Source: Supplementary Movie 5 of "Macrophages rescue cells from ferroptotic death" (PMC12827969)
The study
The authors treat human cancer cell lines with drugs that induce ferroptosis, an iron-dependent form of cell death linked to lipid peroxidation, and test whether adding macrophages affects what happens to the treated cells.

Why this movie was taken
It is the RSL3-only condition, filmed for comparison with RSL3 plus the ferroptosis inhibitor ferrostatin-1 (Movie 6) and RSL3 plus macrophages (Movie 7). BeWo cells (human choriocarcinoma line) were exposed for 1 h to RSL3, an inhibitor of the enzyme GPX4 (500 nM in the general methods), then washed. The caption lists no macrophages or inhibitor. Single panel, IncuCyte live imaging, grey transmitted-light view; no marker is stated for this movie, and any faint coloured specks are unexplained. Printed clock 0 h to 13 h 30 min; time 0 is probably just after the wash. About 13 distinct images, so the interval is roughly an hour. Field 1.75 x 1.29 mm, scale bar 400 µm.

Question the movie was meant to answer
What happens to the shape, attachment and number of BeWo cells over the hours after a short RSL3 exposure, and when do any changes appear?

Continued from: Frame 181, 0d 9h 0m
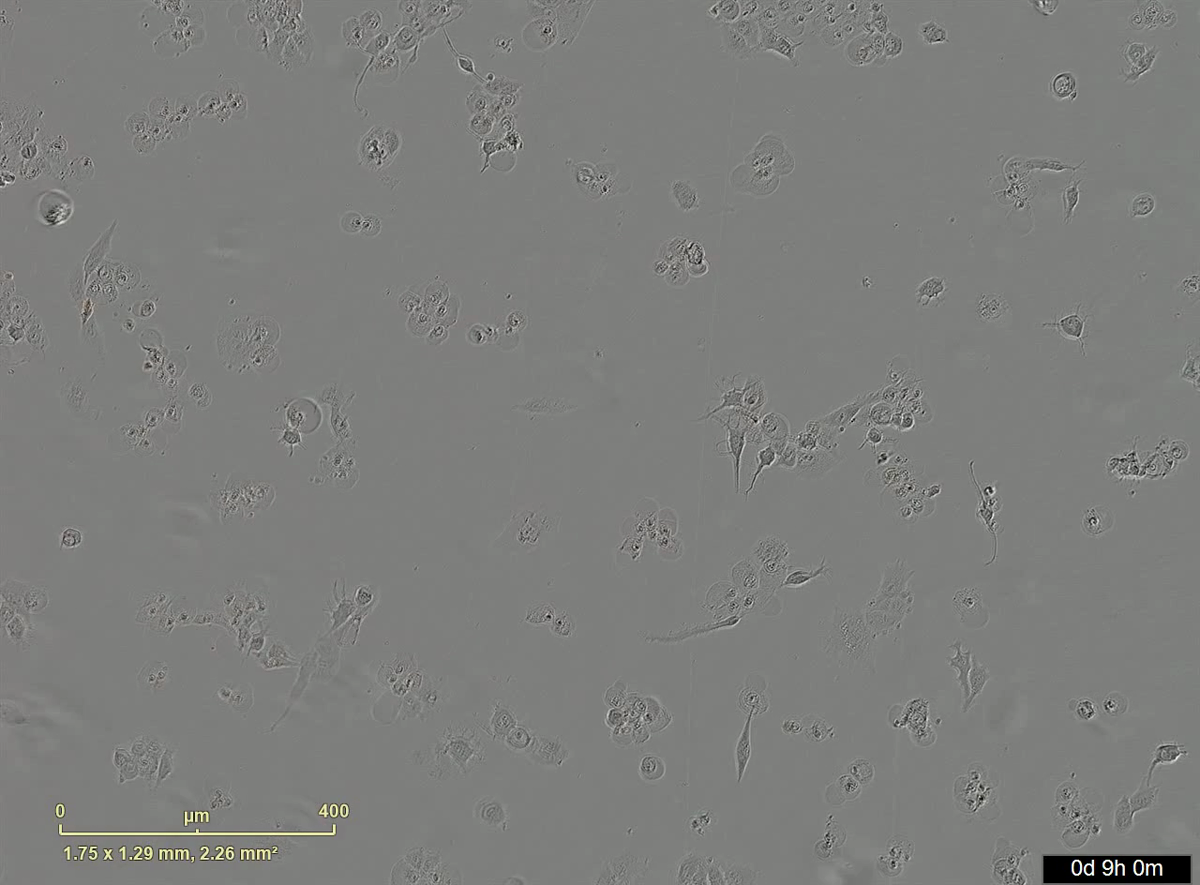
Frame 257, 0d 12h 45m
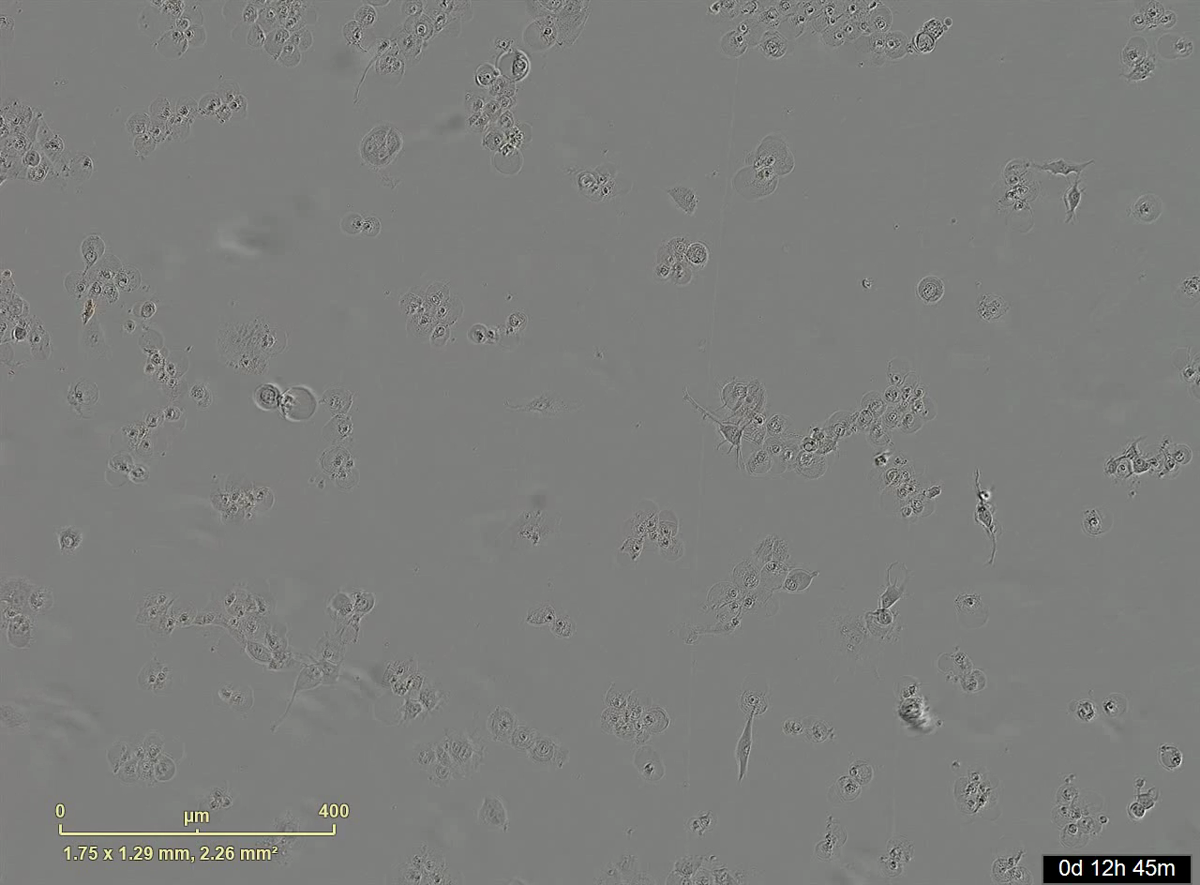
Ballooning is now reaching most of the BeWo cells that still looked intact at 9 h, so elongation was only a temporary sign of survival. In the elongated island right of centre, the tailed cell has collapsed and the stellate cell beside it has swollen into a smooth bubble with a stub of process. The cell bridging to the cluster above has become bubble-rimmed bodies, as has the spread pair near the lower right. These cells probably had more antioxidant or membrane-repair reserve, or less iron, and passed the limit later; damage from dying neighbours could also contribute.

Cells that had already ballooned barely change and mostly stay in place as pale rims around condensed granular cores, consistent with a terminal, possibly ruptured state.

A few cells persist: the spindle below that island and the bipolar cell to its right keep their processes, and cells in the granular right-edge clump now show spiky extensions, so granularity alone did not mark death.

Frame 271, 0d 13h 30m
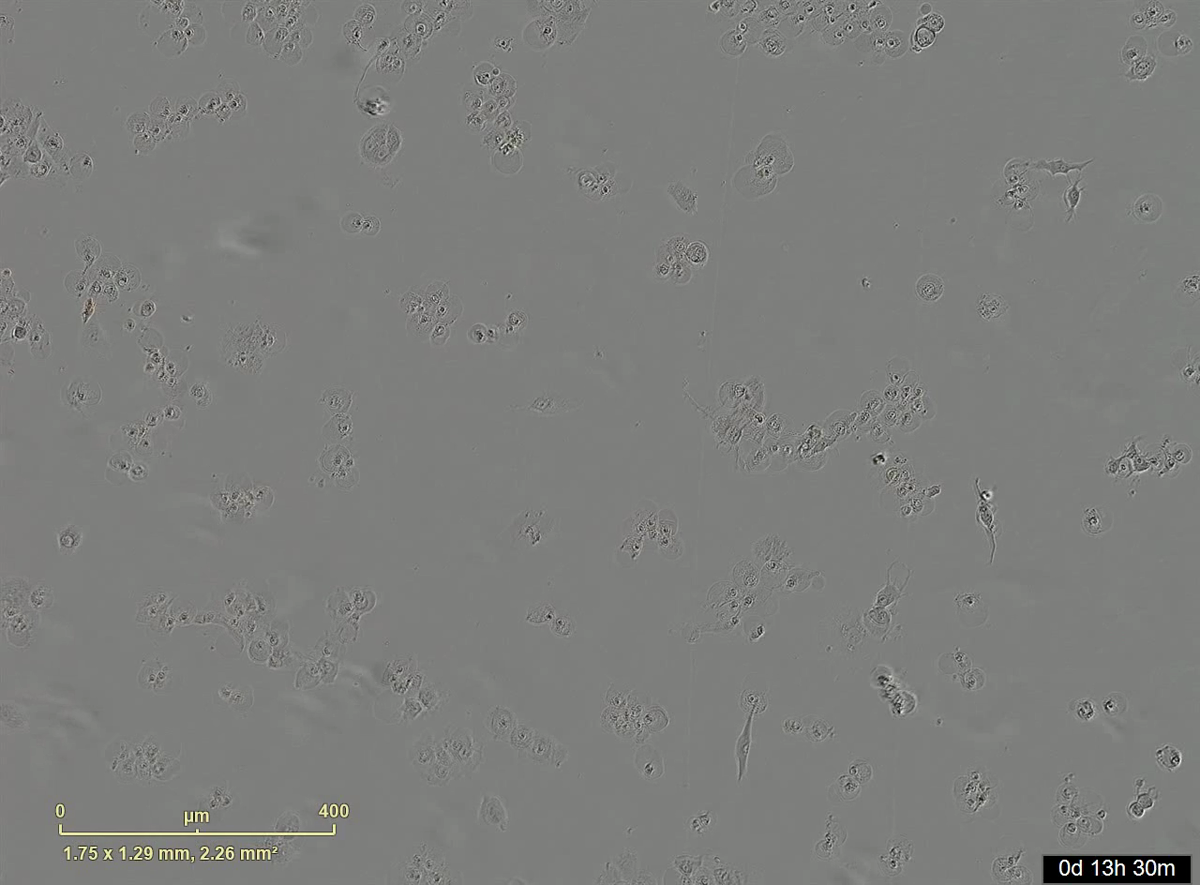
Some of the last resisting BeWo cells are now failing, and a few already swollen ones are deflating or coming off the plastic. The spiky cell at the left end of the cluster above the elongated island has lost its dense body, leaving granular material and a thin remnant of its long process. The long-tailed cell of the lower-left island has lost its process and become rounded, bubble-edged bodies. In the elongated island, the smooth bubble with a stub has flattened around a granular core, with a small bleb at its tip; its membrane has probably ruptured, though no dye confirms leakage.

The large bubble beside the left-hand chain and its dark neighbour vanished together without residue, so detachment is likelier than bursting in place. Most other remnants remain stuck down.

The spindle below the elongated island, the bipolar cell to its right, the right-edge spiky clump and a pair near the upper right still hold their processes, so killing is extensive but incomplete at this time. The widespread ballooning fits ferroptosis; the ferrostatin-1 movie must test that.

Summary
BeWo cells normally keep oxidised membrane lipids in check with GPX4. A covalent RSL3 block probably outlasts the one-hour pulse, letting peroxides build until membranes lose ion control, water enters and the surface balloons. The movie shows only the shape and attachment changes.

At 0 h most cells were spread in small islands. The first pale bubbles appeared by 0 h 45 min, and by 1 h 30 min to 2 h 15 min several islands had smooth domes over condensed cores, while other cells only retracted or extended processes. By 3 h two whole swollen groups had left the plastic. Ballooning was field-wide by 5 h 15 min, took most remaining spread islands by 9 h and nearly all by 12 h 45 min. At 13 h 30 min a few spindle, bipolar and spiky cells persisted. The same file runs on to 25 h 30 min, and these too ballooned, between about 16 h and 20 h. Death was thus early in onset, very uneven in timing, and finally almost complete.

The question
Shape is clear: 0 h 45 min and 2 h 15 min show early bubbles, 5 h 15 min shows ballooning across the field, and 9 h and 13 h 30 min show its spread to most cells. Attachment is fairly clear: some swollen cells left, singly or in groups, but most remnants stayed. Number is poorly resolved: the area covered by cells and remnants fell only about 15% by 13 h 30 min, although few intact cells were left, so objects on the plastic overestimate survivors. Over the same time, covered area in the untreated movie (Movie 3) rose by about 14% and its islands stayed spread; with ferrostatin-1 (Movie 6) area held steady and most islands stayed spread despite some blebbing and rounded cells. That supports RSL3-driven ferroptosis as the main cause, although these are single fields, and without a death dye or lipid-peroxide probe rupture and peroxidation are not shown.

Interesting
Neighbours often ballooned together, yet the spindle below the elongated island kept its shape from 9 h past 15 h while touching a bubble-rimmed cell, and ballooned only by about 20 h. In other cells ferroptosis spreads through membrane contacts that need α-catenin (PMC11947162); here contact did not bring quick death. Mixing treated labelled cells with untreated ones, alongside a lipid-peroxide probe, would separate spread from shared vulnerability.

Several cells elongated before dying, such as the tailed cell of the elongated island, seen at 9 h and collapsed by 12 h 45 min. This could be migration into freed space, stress-driven remodelling or temporary resistance. I am fairly sure of the sequence, not its cause. Tracking single cells with actin and death reporters, with vehicle controls, would test it.

Swollen remnants stayed attached for hours: the upper-left pair kept its pale rims from about 3 h to 13 h 30 min, yet the four-cell island and row of three were lost soon after swelling. Residual adhesions may outlast the membrane barrier in some cells, leaving corpses for phagocytes. Persistence is clear; rupture is not. Impermeant DNA dye, integrin staining and a gentle detachment assay would test this.

